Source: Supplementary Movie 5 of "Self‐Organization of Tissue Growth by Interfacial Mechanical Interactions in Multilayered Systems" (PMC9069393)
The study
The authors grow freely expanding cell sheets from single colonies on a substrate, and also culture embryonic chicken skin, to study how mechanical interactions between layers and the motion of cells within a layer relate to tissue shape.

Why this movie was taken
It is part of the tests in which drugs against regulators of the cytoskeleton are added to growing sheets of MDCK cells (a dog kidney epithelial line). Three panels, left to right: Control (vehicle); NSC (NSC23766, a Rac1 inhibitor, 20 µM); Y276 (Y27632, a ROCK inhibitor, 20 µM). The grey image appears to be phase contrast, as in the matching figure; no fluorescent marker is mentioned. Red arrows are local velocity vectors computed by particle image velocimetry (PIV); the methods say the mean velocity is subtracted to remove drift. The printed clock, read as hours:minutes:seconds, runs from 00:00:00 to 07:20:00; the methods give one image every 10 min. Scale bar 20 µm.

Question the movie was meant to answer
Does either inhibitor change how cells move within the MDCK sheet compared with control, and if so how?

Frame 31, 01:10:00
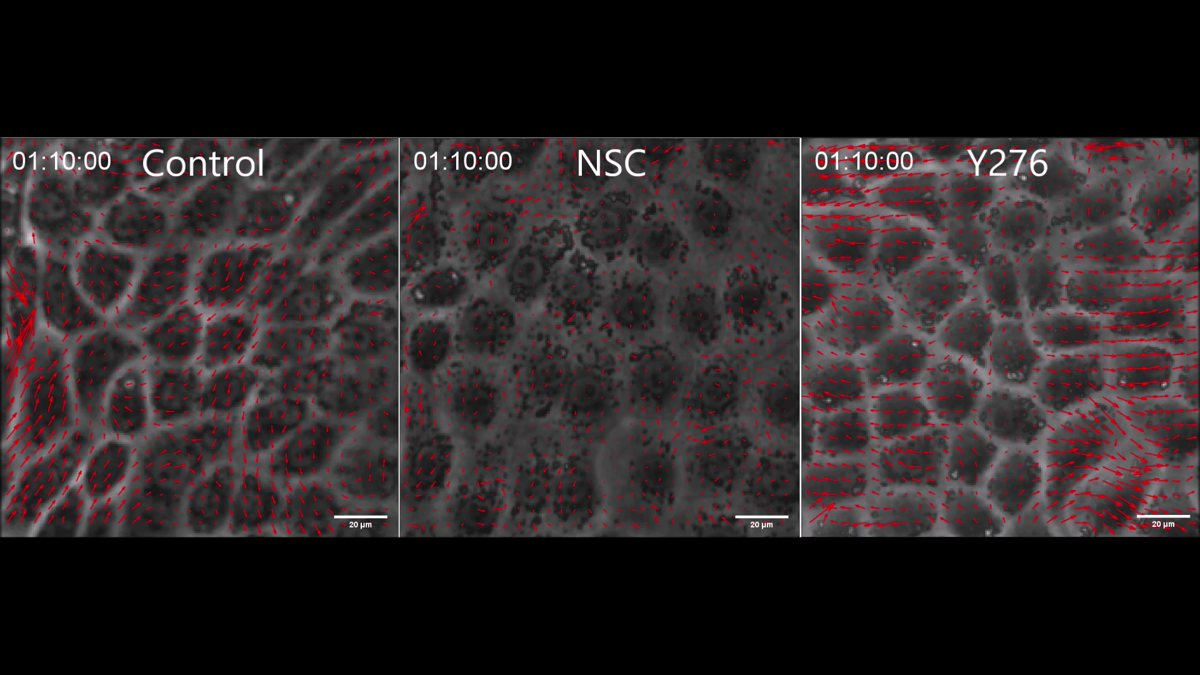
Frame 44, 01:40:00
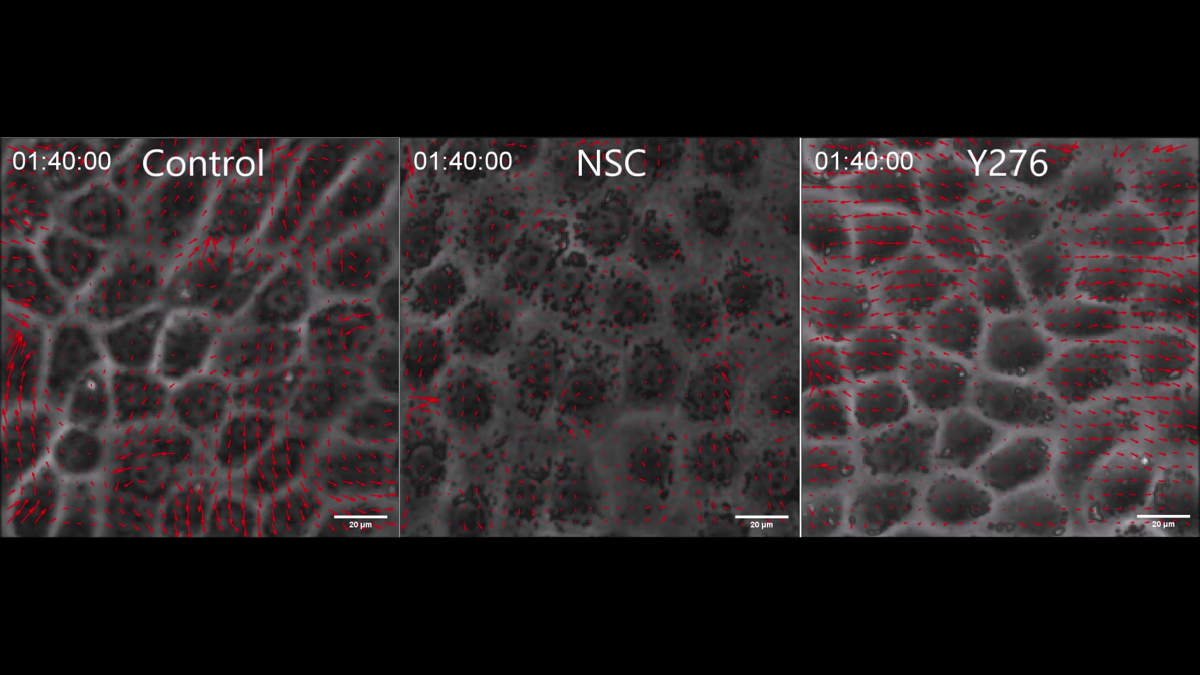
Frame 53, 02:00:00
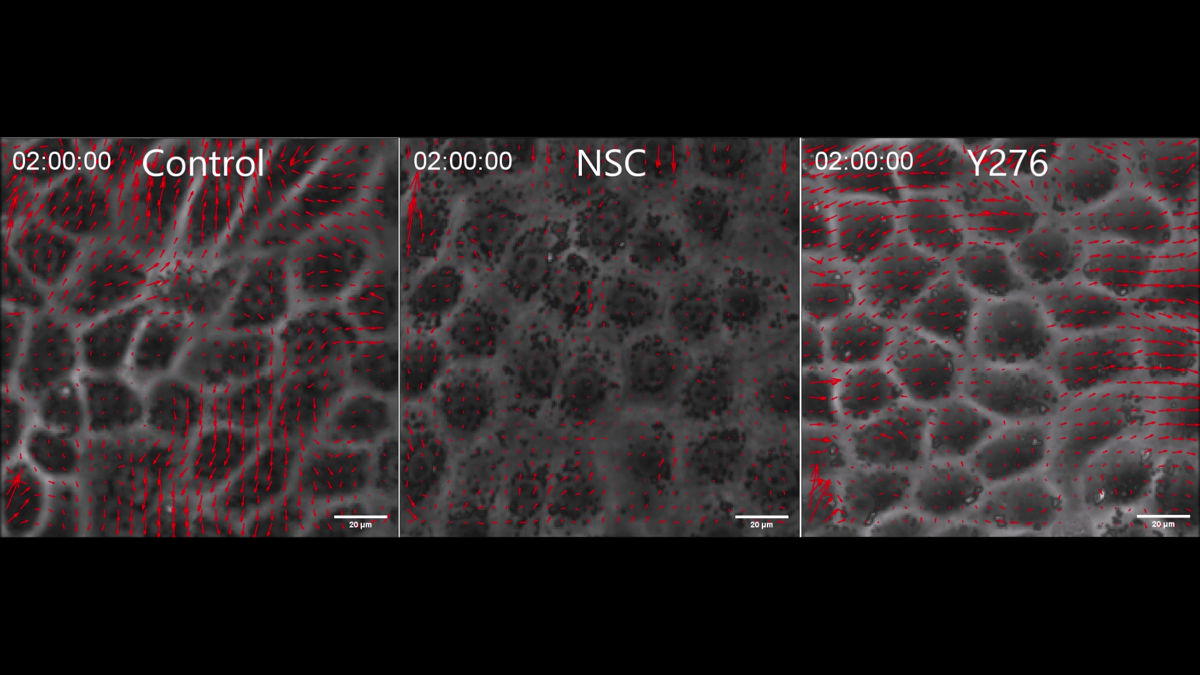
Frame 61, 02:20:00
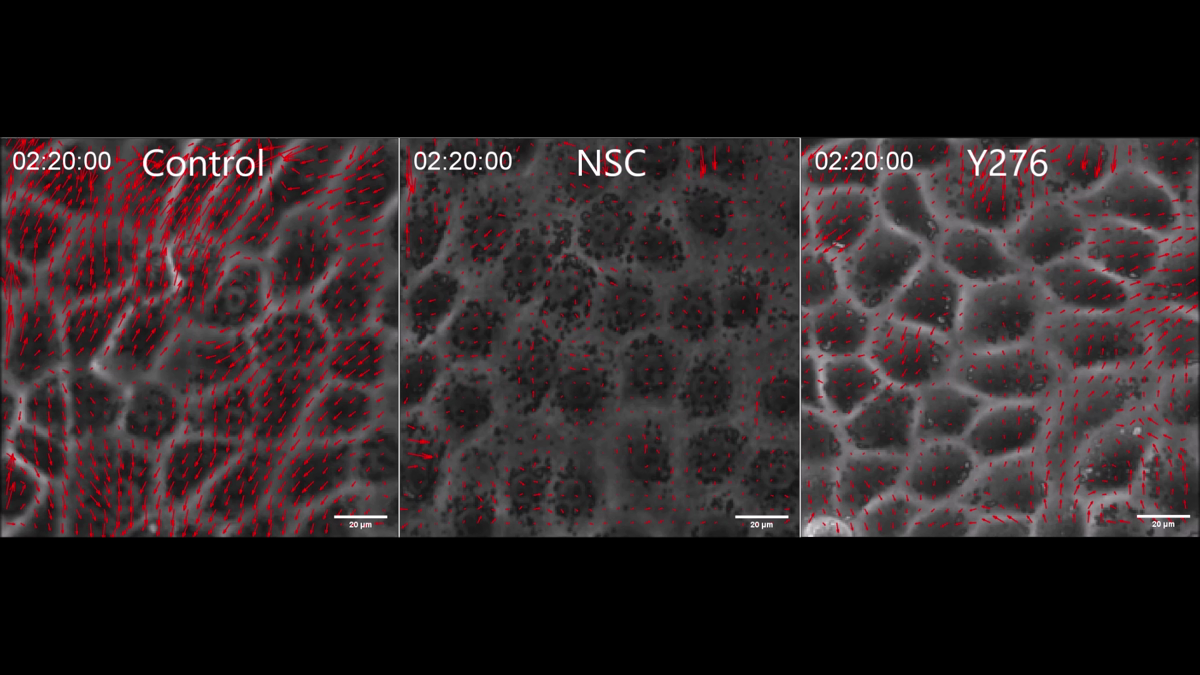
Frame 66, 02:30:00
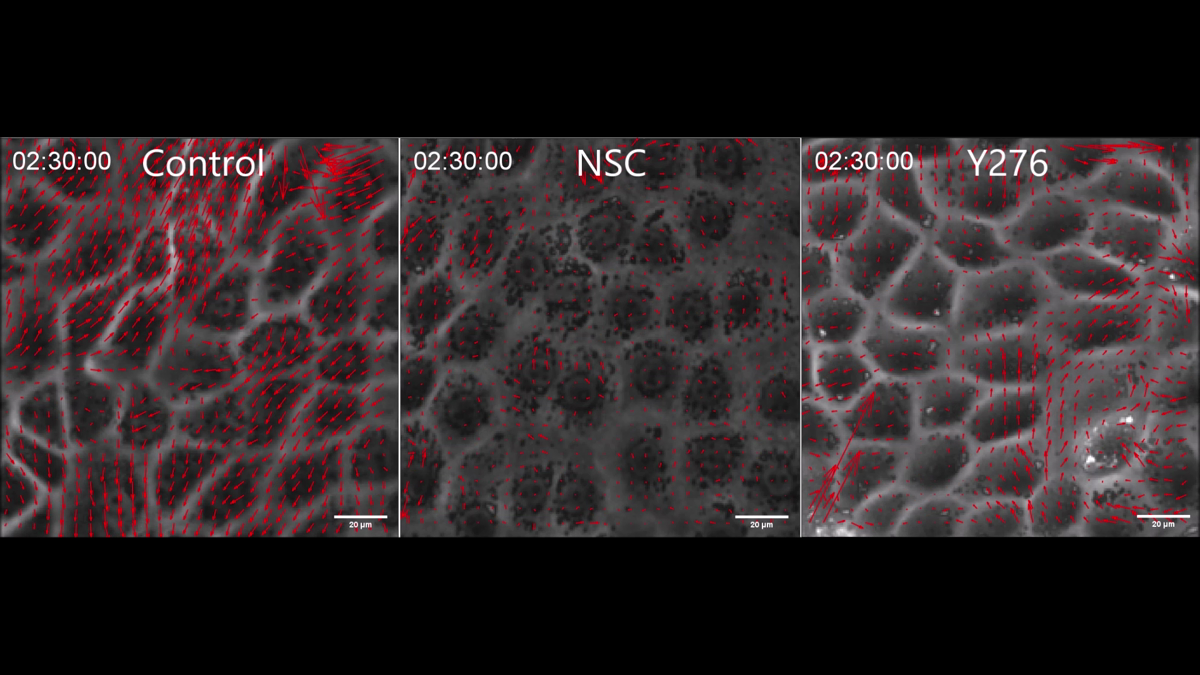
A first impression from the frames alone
Three cells round up within about 40 minutes, roughly 80-100 minutes after sustained stretch begins. Frames: the sheet stretches from about 01:00 to 02:20. Refractile rounded bodies then appear at three separate sites between 02:20 and 02:50, while none are evident in the other two fields in that window. One later spreads back and one site holds an adjoining pair. Knowledge: stretch has been reported to trigger division in MDCK monolayers within an hour or two through Piezo1. Inference: tissue-generated stretch may have released a small burst of mitoses, linking flow to proliferation. Three events, two near the field edge and one ambiguous with death, may be coincidence or inflow of already rounded cells.

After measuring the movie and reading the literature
Three rounding cells, no proven link to stretch
In a drug-treated kidney cell sheet three bright rounded cells appeared within about half an hour, at least two of them apparently dividing, but nothing shows that the stretch before them was the cause, and a second similar stretch was not followed by a similar group.

The decisive tests, a cell-cycle marker and a Piezo1 block, cannot be run on this movie. What remains is one field and three cells.

The stretch is real. An independent velocimetry, checked on synthetic deformations, shows the ROCK-inhibited field lengthening horizontally by 2 to 6% per ten minutes from 0:50 to 2:30, gaining about 30% in area, then recoiling.

All three bright bodies are real. Two of three, A and B, end as small adjoining cells that flatten; the third, C, re-spreads, with an uncertain sister. This fits MDCK mitotic rounding better than death, but there is no DNA marker. Only A is seen from start to finish. B is already bright at the lower border, where tissue flows inward throughout, so its onset is probably off-screen. C is different: flow at the right border turns inward only after the body shows, so C may well have rounded there at 2:30-2:40. My earlier reading that both drifted in was too broad.

Does rounding follow local stretch? Over the preceding 90 minutes, three of four testable cells ranked below their field's median area change (A 6th, C 30th, the later 7:10 cell 16th percentile); a probable Control division ranked 76th. Values near borders are rough, and the two estimates for A differ widely, but by eye A does not enlarge between 1:30 and 2:20. The same field expanded again by about 30% from 3:50 to 5:30, and no rounded body appeared from 5:00 to 7:00, then one at 7:10. That stretch had another axis and followed a recoil, so it is an imperfect repeat.

Some measurements speak for a link. The Control event at 1:50 and the 7:10 event also follow field expansion. With only four visible Y276 events, three in 30 minutes has chance 0.047, before allowing for the window having been chosen afterwards. The NSC division cannot serve as a counter-example, because its earlier history is unseen.

Chance is still adequate. The paper's growth curve implies a doubling near 34 hours; with about 40 cells and a 36-hour cycle, three onsets within some 20- or 40-minute window have chance 0.29 or 0.58. Untreated MDCK in Movie 3 also shows several bright rounded cells together, though not counted.

The paper uses the movie for speed alone; Figure 6f appears to show cell A without comment. Stretch-induced division is known from controlled experiments, and moderate strain did not significantly raise mitosis in quiescent MDCK sheets.

Verdict: probably ordinary mitoses; a causal role for stretch is untested and not supported.

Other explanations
1. Stretch triggered at least one of these divisions (about 13%). For: about 30% expansion came first; stretch-induced division is established; the Control and 7:10 events also follow expansion. Against: low local strain ranks at A, C and the 7:10 cell; no group after the second stretch; B's onset probably off-screen.
2. Dying or extruding cells (about 4% for all three; C alone perhaps 20%). For: speckled look of A at 3:50-4:10 and C at 3:00. Against: A and B leave paired spread cells, C re-spreads. No death marker.
3. Y27632 prolongs the rounded phase, so that more are visible together (about 6%). A stays round about 80 min; no matched Control cell was timed.
4. Focus or display artefact (about 2%). Mean Y276 brightness rises from 74 to 84, but the bodies are local and neighbours stay sharp.

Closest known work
Nearest opened: PMC6381790, stretched Xenopus tissue, 6.47 against 3.22% of cells dividing per hour, the rise fading after 40-60 min. Same link; applied strain, many cells.
PMC5104517 (opened): strained quiescent MDCK sheets accumulate in S/G2 without a significant rise in mitosis; it cites Streichan 2014 for more divisions at 50% stretch.
PMC4696517 (opened): MDCK mitotic rounding; Y-27632 reduces rounding force and escape.
PMC12571905 (opened): MDCK extrusion; restates that stretch promotes division through Piezo1.
PMC5334365 (Gudipaty 2017): could not be opened.
Left as new: only the idea that tissue-made flow under ROCK inhibition does this, which these data do not establish.

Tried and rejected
My first reading, that B and C both drifted in, is withdrawn for C: border flow there turns inward only after the body shows. Using NSC as a division without stretch is also withdrawn, since its earlier strain is unseen. Threshold detection of bright bodies was swamped by bright cell borders, most of all in Control, so counts rest on viewing. Larger search range gave the same strain course. Local strain at A differs between two methods (-2% and -48%): only its low rank is used. B could not be tracked back. Movie 3 mitoses were not counted.

